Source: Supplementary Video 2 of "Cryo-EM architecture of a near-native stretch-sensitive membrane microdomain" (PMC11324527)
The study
The authors examine how the yeast BAR-domain proteins Pil1 and Lsp1, which coat plasma membrane furrows called eisosomes, affect the lipids beneath them, using cryo-EM, simulations and in vitro reconstitution.

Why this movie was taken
It is an example FRAP (fluorescence recovery after photobleaching) recording of a lipid nanotube made without PI(4,5)P2 but with sterol. There are no cells: recombinant Pil1–mCherry (200 nM) was incubated for 30 min with preformed synthetic nanotubes. Top, cyan: TopFluor-cholesterol (1%), a fluorescent sterol. Middle, magenta: Pil1–mCherry. Bottom, yellow: DOPE-Atto647N, the control lipid. The white box in the top panel probably marks the bleached region, but this is not stated. Wide-field microscopy; the methods describe five frames before bleaching a small protein-coated region, then images every 500 ms. The printed clock runs from 0 to 60 s. Scale bar 5 µm.

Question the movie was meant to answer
How does the fluorescence of the sterol, the protein and the control lipid behave over time in and around the bleached region when the membrane lacks PI(4,5)P2?

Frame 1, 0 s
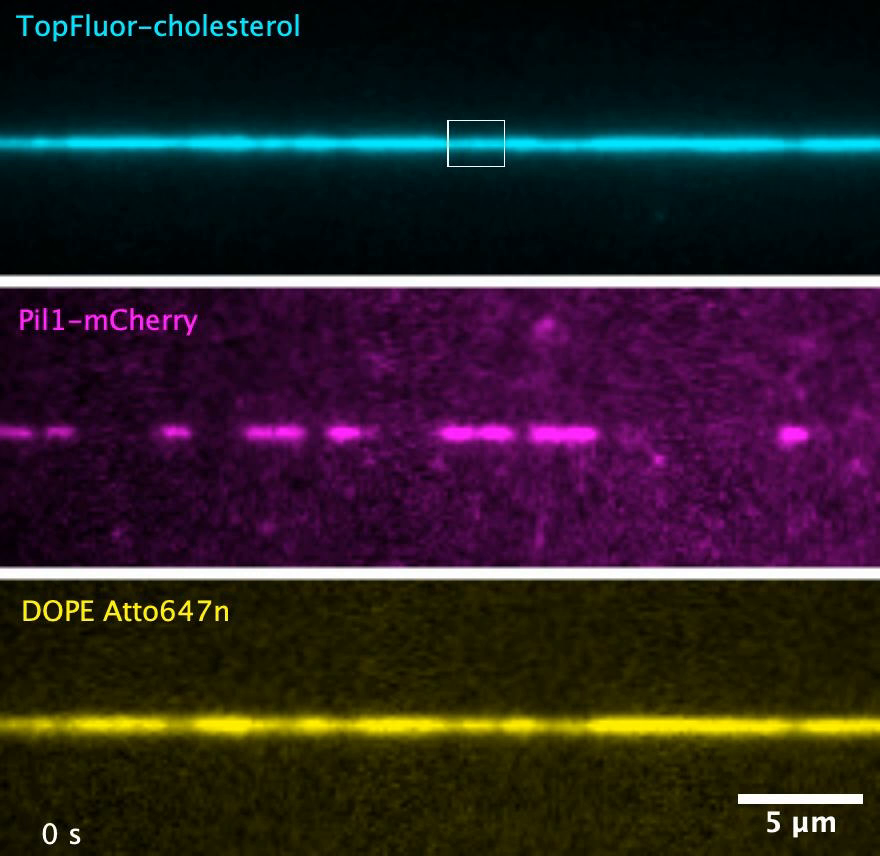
Pil1 has assembled into separate patches on a synthetic lipid nanotube, even though the membrane lacks PI(4,5)P2, so electrostatic attraction to other anionic lipids is probably enough for binding. In yeast, Pil1 and Lsp1 are known to form banana-shaped dimers that polymerise into lattices on the cytosolic face of eisosome furrows. Here the lattice coats the tube from outside, with bare membrane between patches.

The fluorescent sterol and DOPE both run the whole length of the tube, so the bilayer is continuous beneath and between the coats. Both lipids are dimmer where Pil1 sits, clearest for DOPE. Since both drop together, Pil1 has probably constricted the tube, leaving less membrane per unit length, as other BAR scaffolds do; partial lipid exclusion or quenching could also contribute.

The boxed segment, about 2 µm long, lies within a Pil1 patch, and all three signals are still present, so this looks like the pre-bleach state. Bleaching there will test mobility: free lipids should diffuse in from neighbouring membrane within seconds, whereas lipids held by the coat would return slowly or incompletely. DOPE serves as the reference for general obstruction, so a lag in sterol alone would point to selective retention. Pil1 recovery would report subunit exchange.

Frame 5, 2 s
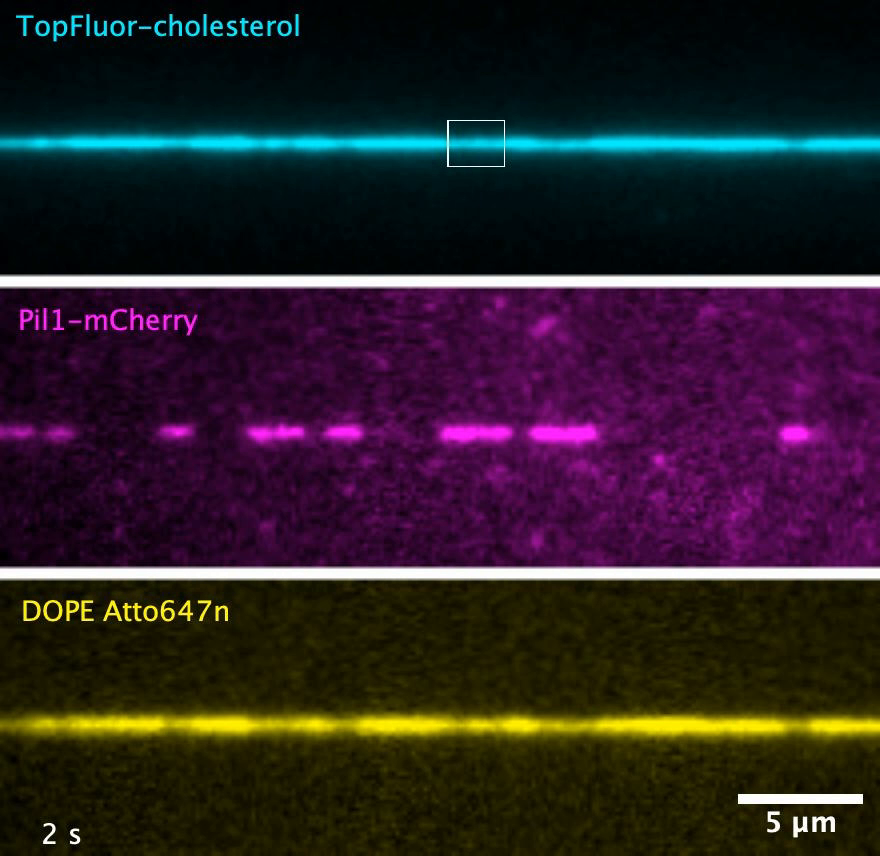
The Pil1-coated nanotube is at steady state, and nothing has been bleached yet: sterol, protein and DOPE all keep their signal in the boxed segment through these first 2 s. This run matches the five pre-bleach frames in the methods and gives the baseline for judging recovery.

The Pil1 patches keep their positions and lengths, and the gaps between them stay open. That fits subunits held in a lattice better than dimers sliding freely along the tube, although 2 s is too short to rule out slow growth or exchange. The DOPE dips, and the weaker sterol dips, persist beneath the same patches, so they are a stable property of the coated membrane rather than noise, which supports the earlier idea of constriction.

A steady profile does not mean immobile lipids. Molecules could be crossing the coat edges in equal numbers both ways, and only bleaching will expose that exchange.

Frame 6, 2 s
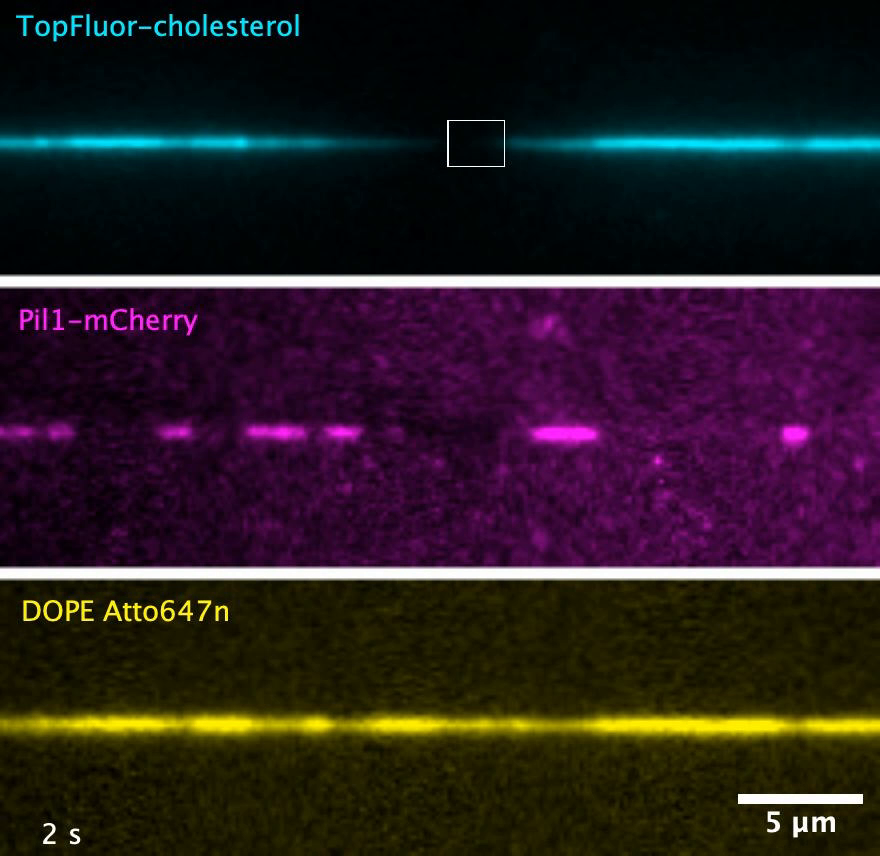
The bleach has just been delivered, and the three components respond differently. Pil1–mCherry is extinguished in the boxed patch, while the patch about 1 µm away stays bright; this is almost certainly dye destruction rather than coat disassembly. The sterol is almost gone from the box and has lost at least half its signal over roughly 11 µm of tube, grading outward on both sides. Mobile TopFluor-cholesterol probably diffused through the bleaching zone during the pulse, spreading the loss, though a sensitive dye reacting to the beam's fringe could add to it.

The sterol profile rises sharply near the outer edges of neighbouring Pil1 patches, which hints that coats slow sterol passage without sealing the tube. One frame cannot establish this.

DOPE remains continuous through the box, so the nanotube is not severed. It has been bleached too, but mildly: it drops by about a quarter in the adjacent short bare gap and under the nearest coats on both sides, and less in the box. DOPE is therefore a usable but noisy reference, because it starts its recovery from a far smaller loss than sterol.

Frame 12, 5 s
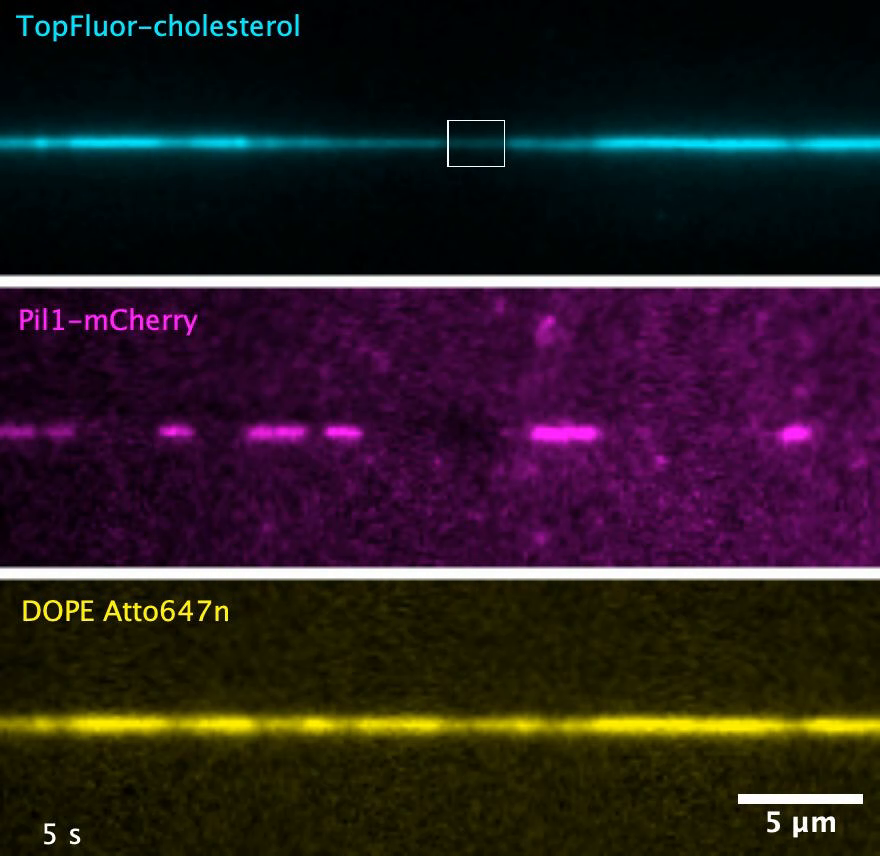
Unbleached sterol is now diffusing along the bilayer into the bleached stretch, and it is entering the bleached coat as well as the bare membrane. TopFluor-cholesterol forms a faint but continuous line through the box, where it has climbed from a few per cent to about 30% of its starting share, and the broad gradient has flattened. Molecules are being redistributed over micrometres within 3 s, as expected for a fluid membrane. The box rises almost in step with the bare gap beside it, so much of the sterol beneath this coat exchanges within seconds.

Pil1–mCherry shows no return, and neighbouring patches keep their lengths, so subunits exchange little on this timescale. The DOPE dip under the bleached patch also persists, consistent with a dark but intact coat.

Sterol still steps up sharply at the outer edges of Pil1 patches on both sides of the bleached zone. This strengthens the idea that coats slow its passage, although constriction beneath them also lowers the signal. DOPE is refilling too: its mild loss has partly reversed in the short bare gap and under the nearest coats, to roughly 90% of baseline, whereas the bleached coat still lacks about a quarter of its DOPE.

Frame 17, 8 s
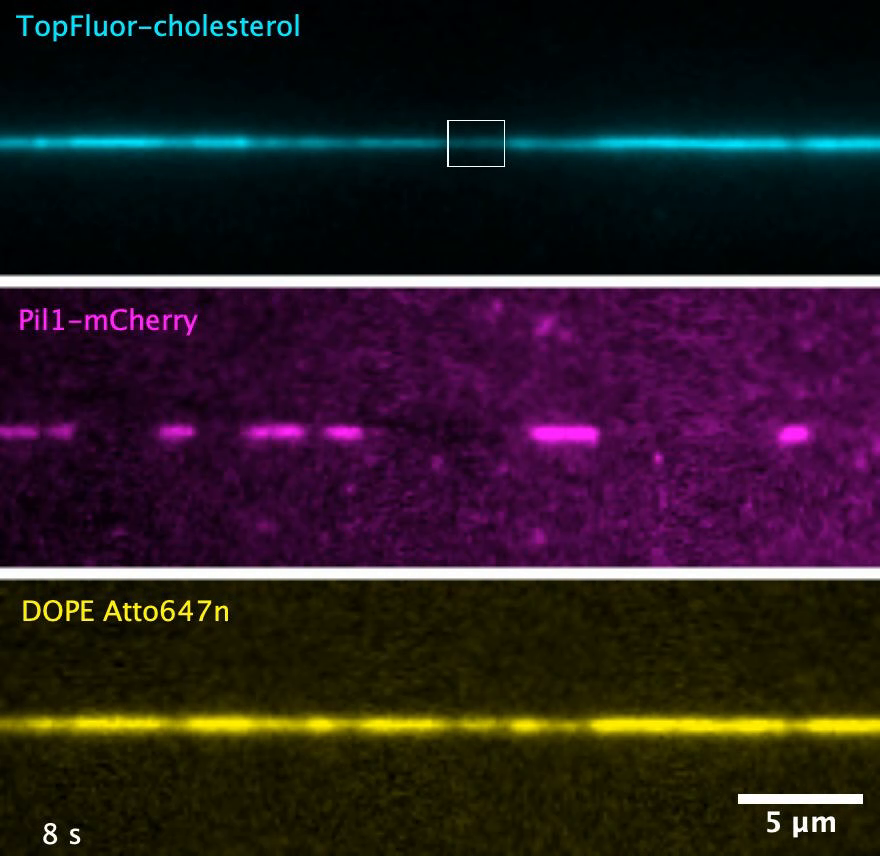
Sterol keeps seeping into the depleted stretch, and the bleached coat is gaining along with the bare membrane beside it. Between 5 and 8 s both the boxed segment and the bare gap on its longer side brighten by about a third, so the box seems limited mainly by how much sterol reaches its edges. The bare gap now looks brighter than the coated membrane flanking it, so TopFluor-cholesterol is beginning to regain the DOPE pattern, as expected if coated tube holds less membrane per unit length.

Constriction cannot explain everything, though. Comparing bare membrane with bare membrane, sterol is still much brighter beyond the neighbouring coats than between them, while DOPE is nearly even. The sterol drop falls mainly across the coated segments, which suggests that Pil1 coats are the main resistance to its diffusion along the tube. DOPE has recovered most of its loss in the short bare gap but remains about a quarter low under the bleached coat, so the coat may hinder more than sterol.

Pil1–mCherry has not returned, and the surrounding patches hold their edges, so the lattice still shows no detectable subunit exchange or growth.

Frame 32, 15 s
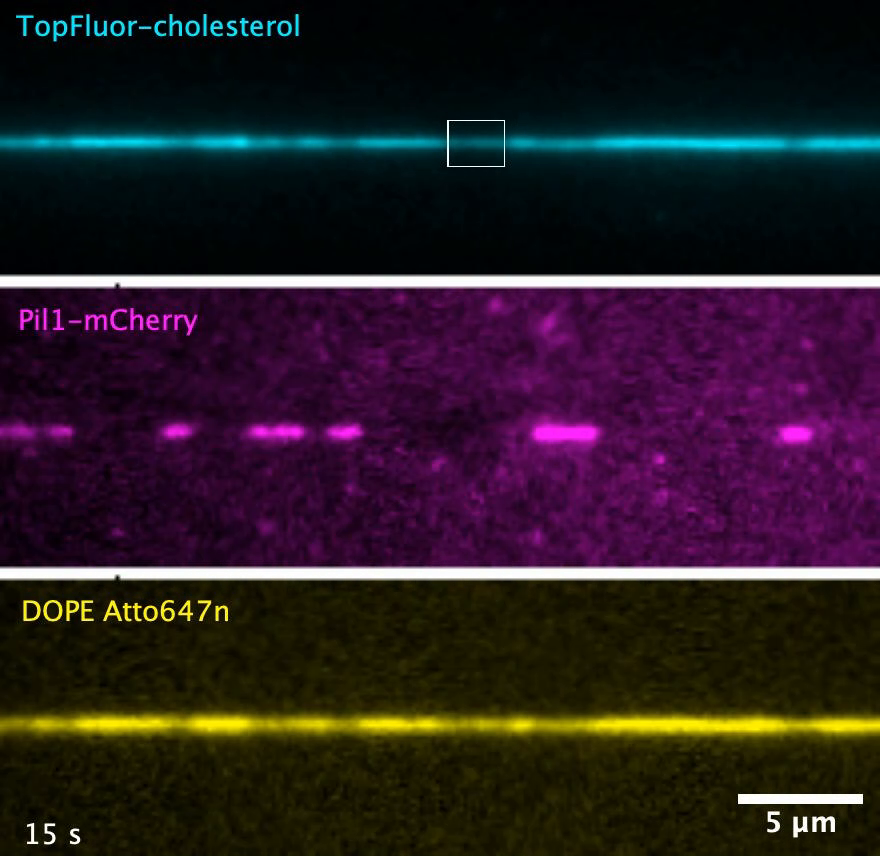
TopFluor-cholesterol is still refilling the depleted stretch, and it must be crossing Pil1-coated membrane to do so. The short bare gap between the two neighbouring coats on the longer side now stands out as a bright segment, and the next bare gap, leading up to the bleached coat, has brightened to about 70% of its starting share. The coats are therefore permeable to sterol.

The sterol profile increasingly resembles DOPE's, but bare membrane inside the zone is still dimmer than bare membrane beyond the coats. The boxed segment is the dimmest, at nearly 60% of its starting share, yet it has risen by the same proportion as the bare gap since 8 s, so it is following its supply rather than stalling. Slowness along the tube proves little by itself, since free diffusion over this distance could take about 10 s; the steps across coats are better evidence of resistance. A narrower tube also carries less lipid flux, even if sterol mobility is unchanged.

Pil1–mCherry has not returned after about 13 s, and neighbouring coats hold their edges, consistent with a stable lattice. DOPE is back near its baseline in the short bare gap and remains roughly a fifth low under the bleached coat.

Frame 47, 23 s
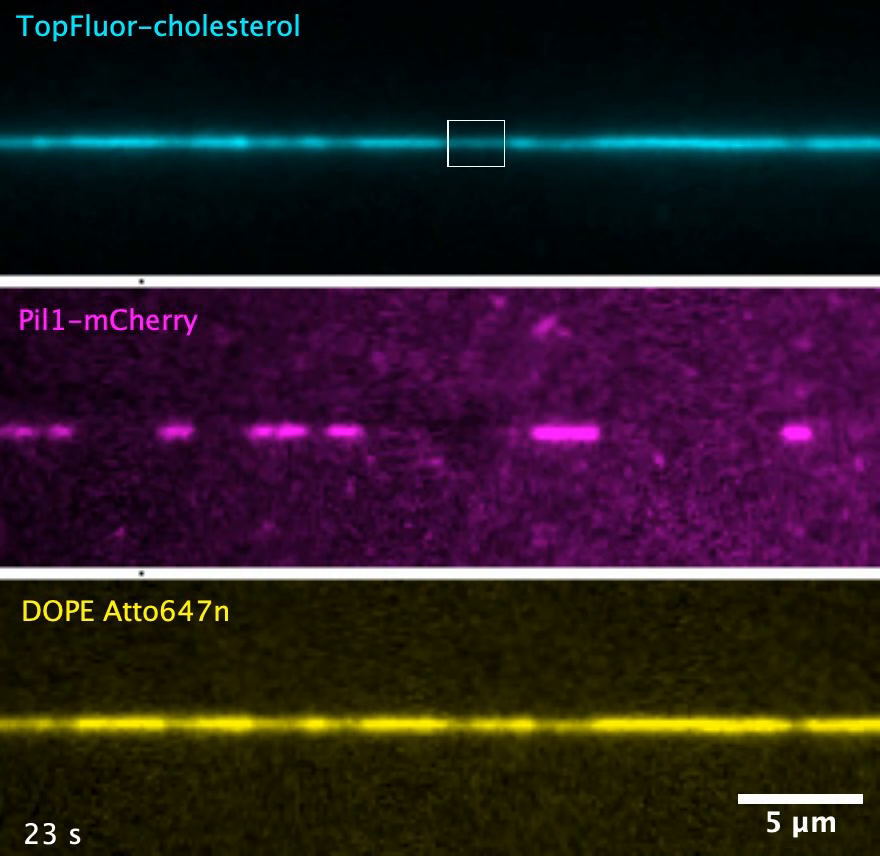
Sterol exchange across the coats is now evening out the nanotube. Bare membrane beyond the neighbouring coats has dimmed by a few per cent since 15 s, while the bare gap leading to the bleached coat has gained about 12%. The contrast between outer and inner bare membrane has therefore shrunk. Redistribution probably explains much of this, although bleaching by repeated imaging could also dim the outer membrane.

TopFluor-cholesterol in the box has gained about 12% too, so the bleached coat is still being refilled at the pace of its neighbouring membrane. It nevertheless looks darker than sterol beneath the unbleached neighbouring coats, although before the bleach these coated segments were nearly alike. Relative to the bare membrane at its edges, the box holds about four-fifths of the sterol it held before. That points to two behaviours beneath the coat: most sterol exchanging quickly, and a minority exchanging slowly.

Pil1–mCherry shows no clear return about 20 s after bleaching. DOPE under the bleached coat also remains about a fifth below its starting share, while the adjacent short gap has recovered, so the slow fraction need not be specific to sterol.

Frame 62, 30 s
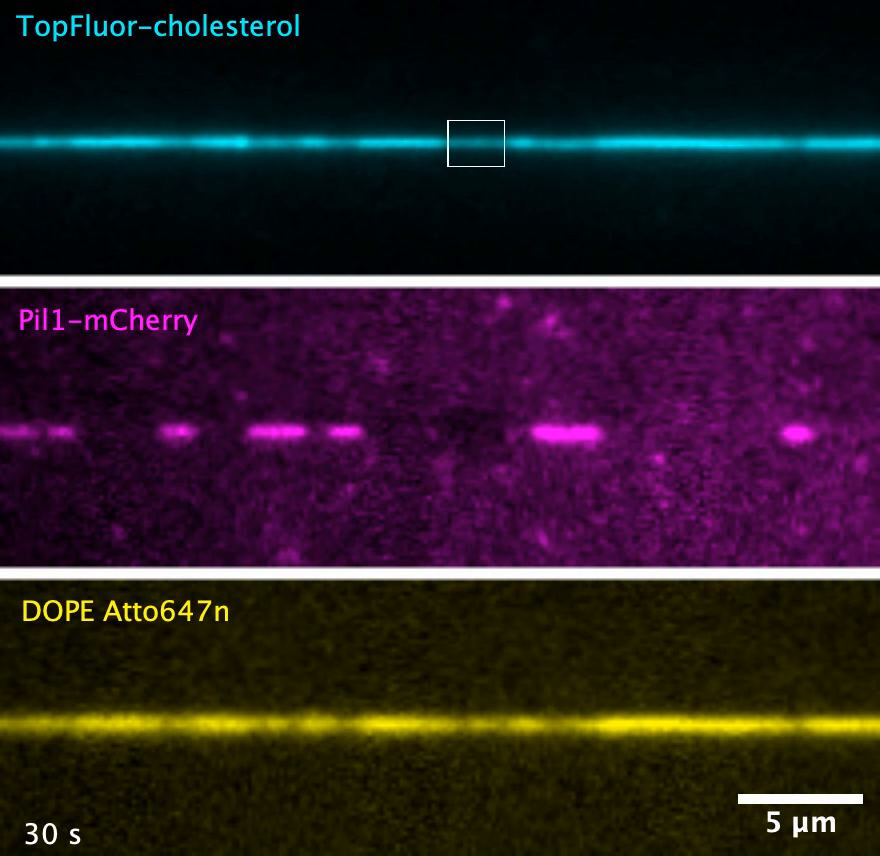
Sterol redistribution along the bare nanotube is settling, and the bleached coat is approaching a partial recovery. TopFluor-cholesterol in the bare gaps beside the box has returned to nearly 90% of its starting share, measured against membrane far from the bleach, and the boxed segment to about 70%. Both are still rising slightly against that reference; the tube also brightens a little everywhere in sterol, probably from a small focus change, which is not recovery.

Distance no longer explains the remaining deficit. With replenished membrane at its edges, the coat's interior is only about 1 µm from a supply, a distance lipids in a fluid bilayer typically cross in roughly a second. Since about 8 to 10 s the box has stayed near four-fifths of what its local supply predicts, so a minority of the sterol is probably exchanging very slowly beneath the lattice. This is milder than a sealed coat: an endophilin scaffold on lipid tubes gave essentially no lipid recovery in 90 s [PMC5576516]. DOPE is low there too, so general obstruction remains as likely as sterol retention.

Pil1–mCherry has not returned about 28 s after bleaching, and neighbouring patches keep their lengths, supporting a stable lattice.

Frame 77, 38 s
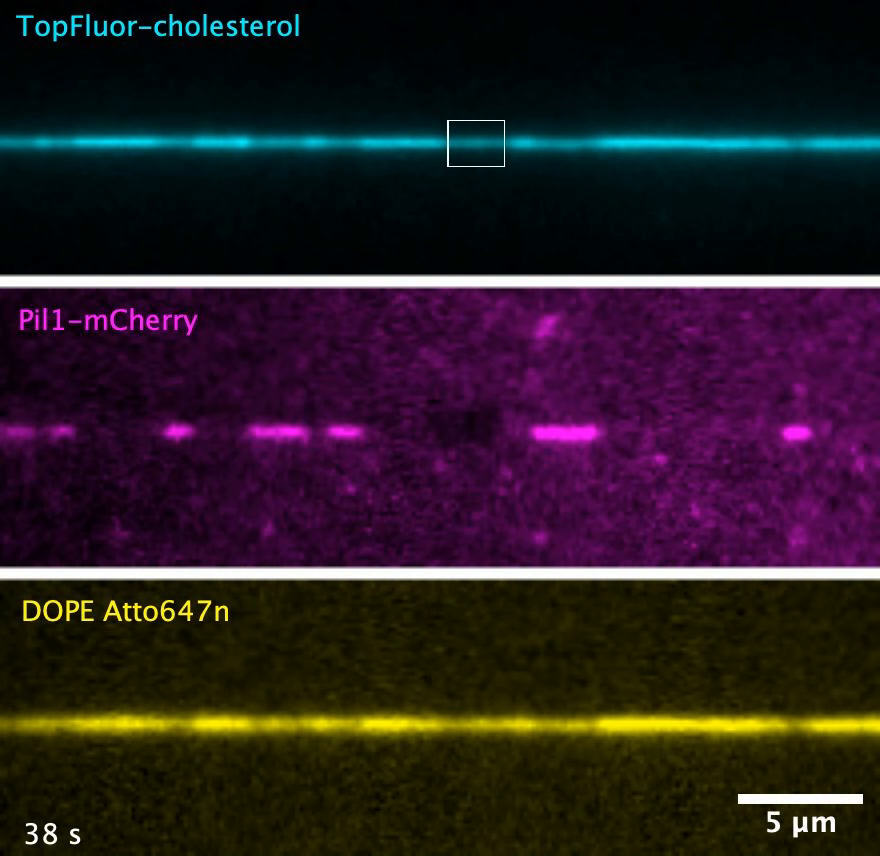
The nanotube is close to a plateau: sterol in bare membrane has nearly evened out, and the bleached coat has stopped gaining clearly. TopFluor-cholesterol in the box holds a little over 70% of its starting share, against 85 to 90% under the nearest unbleached coats, and remains the darkest stretch. Bare membrane on both sides, including far from the box, has dimmed by a few per cent in sterol and DOPE alike, so repeated imaging or focus is probably lowering both signals.

The bare gaps and most of the box were refilled by sterol that crossed or entered coats, so the lattice does not hold all the sterol beneath it. One explanation is two pools beneath Pil1, a larger one that passes through and a smaller one that exchanges very slowly; light damage to the bleached coat could also contribute. Uniformly slow diffusion fits less well, because the box followed its neighbours within seconds and then stopped short.

Pil1–mCherry has not returned after about 36 s, and neighbouring patches keep their edges, so the lattice looks stable without PI(4,5)P2. DOPE keeps its dips, with the one under the bleached coat still about a fifth deeper than at the start.

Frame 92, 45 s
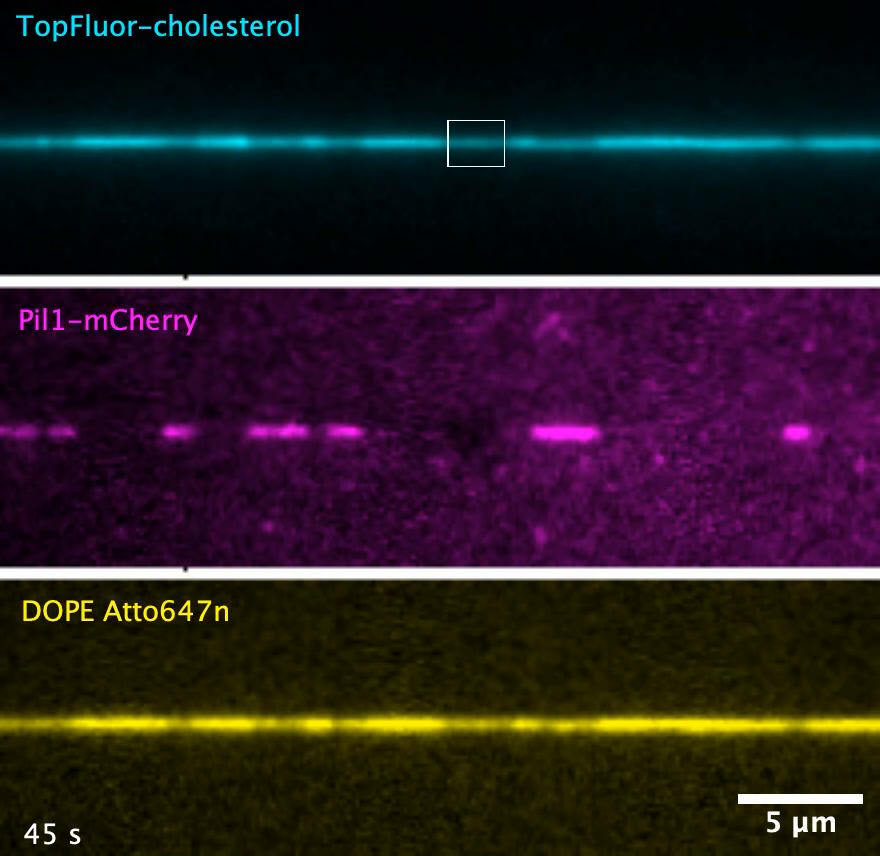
The nanotube stays near its plateau, with no resolvable net sterol recovery beneath the bleached Pil1 coat. TopFluor-cholesterol in the box keeps roughly three-quarters of its starting share, and about four-fifths relative to the bare membrane at its edges. All the sterol along the tube has dimmed by about 8% since 38 s, and DOPE far from the box by a similar amount, so imaging is probably bleaching both dyes, with focus drift possibly adding. Because the box dims with the rest of the tube, a very slow influx could be hidden, and the flat signal does not prove that the remaining sterol there is completely immobile.

Pil1–mCherry has not returned about 43 s after bleaching, and neighbouring patches neither spread nor shrink. That fits a stable lattice, but it also needs a qualification: recovery requires unbleached Pil1 free to bind, and the movie does not show how much is available. A dark surround near the bleached coat has not filled in, which suggests that much of the background protein is stuck to the surface rather than freely diffusing.

